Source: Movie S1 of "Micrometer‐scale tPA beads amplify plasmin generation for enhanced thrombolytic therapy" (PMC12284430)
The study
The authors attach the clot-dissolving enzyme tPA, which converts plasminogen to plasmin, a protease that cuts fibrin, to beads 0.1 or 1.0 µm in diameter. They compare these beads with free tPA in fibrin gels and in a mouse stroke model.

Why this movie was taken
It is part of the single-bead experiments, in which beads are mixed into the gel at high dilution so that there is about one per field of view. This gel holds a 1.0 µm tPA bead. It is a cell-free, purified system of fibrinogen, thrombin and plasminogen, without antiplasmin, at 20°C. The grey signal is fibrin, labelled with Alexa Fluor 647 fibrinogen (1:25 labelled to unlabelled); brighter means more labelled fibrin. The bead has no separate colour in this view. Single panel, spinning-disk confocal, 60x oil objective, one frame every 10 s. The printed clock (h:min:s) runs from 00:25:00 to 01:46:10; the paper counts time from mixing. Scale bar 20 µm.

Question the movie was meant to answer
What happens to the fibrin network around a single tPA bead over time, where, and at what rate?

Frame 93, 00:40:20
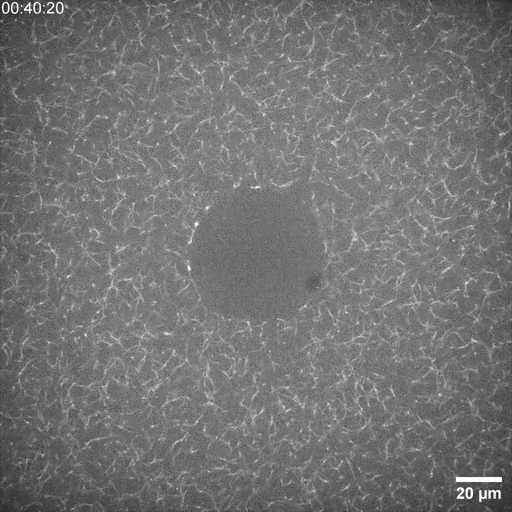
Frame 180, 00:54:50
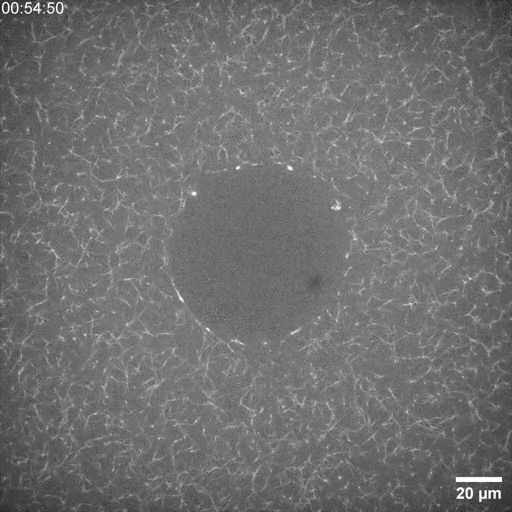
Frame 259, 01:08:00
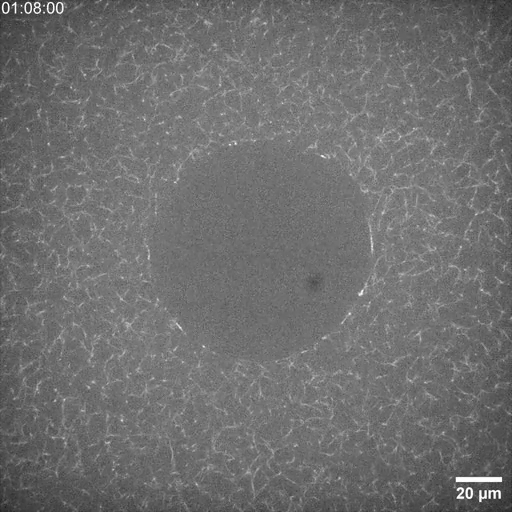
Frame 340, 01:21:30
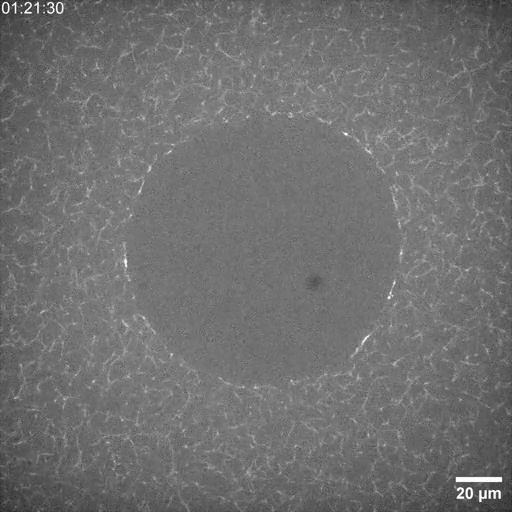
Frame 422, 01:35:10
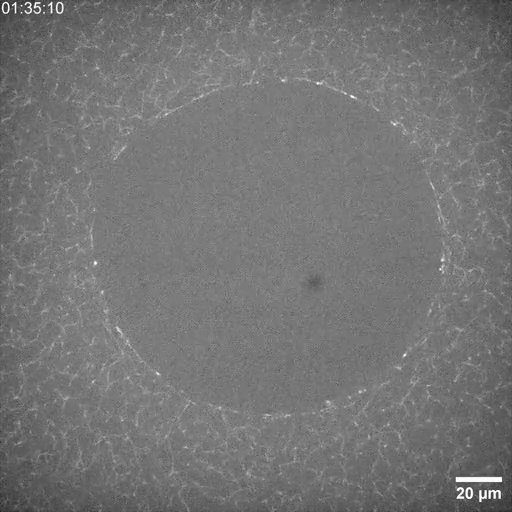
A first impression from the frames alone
Cavity radius grows almost exponentially: front speed scales with radius. The notes report that the front accelerates but do not test a form. Their radii (28, 37, 47, 58, 73, 90 µm) give fractional growth of about 0.019, 0.018, 0.016, 0.017 and 0.019 per minute. That is nearly constant, so the radius roughly doubles every 38-40 min. A well-mixed cavity with constant plasmin concentration and a reaction-limited border would advance at constant speed, and a fixed plasmin pool spread over a growing border would slow down. Speed proportional to radius needs active plasmin at the front to grow roughly with cleared volume (sphere) or cleared area (cylinder). One guess is that each newly dissolved shell contributes its own plasminogen and recyclable fibrin-bound plasmin, making the lysis autocatalytic. Leaking tPA, mechanical pull, or confinement by the chamber walls could also speed the front. An off-plane section of a sphere could not create the acceleration from constant radial growth, because it would give a falling apparent speed.

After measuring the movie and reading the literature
Clot-dissolving hole around a bead speeds up
In the one movie available, the hole that a clot-dissolving bead opens in a fibrin gel widens two to three times faster late than early, rather than at the steady rate the paper describes; whether the growth is truly exponential, and what drives it, could not be settled.

A 1 um bead carrying tPA opens a round hole in a fibrin gel. The paper says such holes widen linearly. The first reader proposed that radius grows exponentially, front speed being proportional to radius, through autocatalytic lysis. The tests that cause needs (visible enzyme, z-stacks, bead-free gel, inhibitors, more long movies) are not available, and neither other movie shows a bead hole. What follows concerns one hole.

I traced its border in all 488 frames from loss of fibre texture. It does accelerate. Radius goes from 18.8 um at clock 25 min to 51.2 at 75 and 89.1 at 106. Speed is 0.54 um/min at 30-55 min, 0.77 at 55-80 and 1.2 at 80-102, by six agreeing measures, and rises in 8 of 8 sectors, 1.6- to 2.9-fold. Over 40-102 min a straight line misses by 1.87 um rms, an exponential by 0.63. In 20-25 min blocks the fractional rate is 0.017-0.020 per minute, as the reader estimated.

The exact law is not established. Two straight segments breaking near 82 min fit better in 6 of 6 measures and 7 of 8 sectors, though the two forms tie if the last four minutes are included. The exponent linking speed to radius moves from 0.68 to 0.97 with the window. On average, speed stayed flat from 55 to 80 min while radius grew by half. That plateau is itself soft: four sectors slowed and four sped up, and the bootstrap just reaches the exponential value.

The cause is open. Feedback at the rim is plausible, since plasmin(ogen) gathers there and antiplasmin is absent. But time and radius rise together in one bead. Fibre contrast far away falls to 0.53; I found no clear extra loss ahead of the front (nearer half worse in 2 of 4 comparisons), so bleaching may suffice, yet uniform weakening of the gel stays possible. Late growth is lopsided, so local weakness or a neighbouring hole may add to it. Fibre motion is confined to about 20 um ahead, though its share grows.

The paper plots ten beads to 50 min, near linear with a slight upward bend and a falling fractional rate, which speaks against a general exponential. The movie's fast phase lies beyond that plot and is not mentioned. Its simulations contain no moving front. Seven searches found no report of an accelerating single-bead hole. The modest result is that the authors' own example departs from the linear law.

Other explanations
1. The whole gel weakens with time, so speed depends on time and not radius (about 25%). For: fibre contrast 94-110 um away falls to 0.53 of its start. Against: bleaching over 488 exposures predicts the same. Test run: in fixed rings, loss rate shows no consistent rise as the front nears; at equal radius and time, the half nearer the front had lost more in 2 of 4 comparisons (0.559 v 0.595, 0.488 v 0.557), less in 2 (0.614 v 0.604, 0.538 v 0.523). So no clear weakening that spreads ahead of the front; uniform weakening is not excluded without a bead-free gel.
2. Local late effects: weak gel, neighbouring hole, or coverslip geometry (about 20%, mainly after 82 min). For: break near 82 min, uneven late growth, centre drifting from x=258 to 279 px; the paper says halos coalesce. Against: 8 of 8 sectors speed up at that stage.
3. Mechanical pull as main cause (about 7%). Fibres 5-10 um ahead move 0.2 um per 5 min early and about 1 um late while the front advances 2.2 and 6-7.5 um; beyond 20 um 0.2 um or less. Against my low figure: the share at 5-10 um rises from about 9% to 13-20%, and displacement at the border itself was not measured.
4. Off-centre section of a sphere: gives falling, not rising, speed (geometry); may explain the fast first 5 min.
5. Segmentation, drift or scaling artefact: rejected; 6 measures agree, drift 0.4 px or less per 5 min.

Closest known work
Nearest: PMC12284430 (source, opened). Same beads, gel and 'self-propagating' front; it reports linear growth to 50 min for 10 beads. Left as new: in 1 hole followed to 106 min, speed rises two- to threefold, contrary to 'linear'. PMC5547096 (opened, passages): lysis-front model and clots with tPA at the edge; the number of tPA molecules per clot surface sets speed. Planar edge, single front velocities, no growing cavity or acceleration in the passages read. PMC5501595 (opened, passages): lysis front following a clotting front, velocity from the first 5 min. PMC3891004 (opened, passages): confocal tPA penetration with carboxypeptidase B; no growing hole. PMC4373877 (abstract seen in search only): plasmin amplifies lysine-site plasminogen accumulation, the likely feedback, without front kinetics.

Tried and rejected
First-crossing edge at 1.6 x noise floor: fails on noise inside the hole. First area-segmentation run gave no output; two runs crashed and were rewritten. Power law from mixing (rms 2.1) and finite-time blow-up (3.2) fit badly on 25-102 min; quadratic (0.63) and offset exponential (0.50) do better than pure exponential (0.73), so the form of the curve alone does not identify a mechanism. On 40-106 min the penalised fits of exponential and two segments are equal (AIC -6.3 and -6.2), which counts for the exponential. Cumulative fibre displacement from frame 93: false matches, not used. Contrast loss as a test of weakening ahead of the front: no clear result. The last minutes have rays near the right field edge, so conclusions rest mainly on data to 102 min.

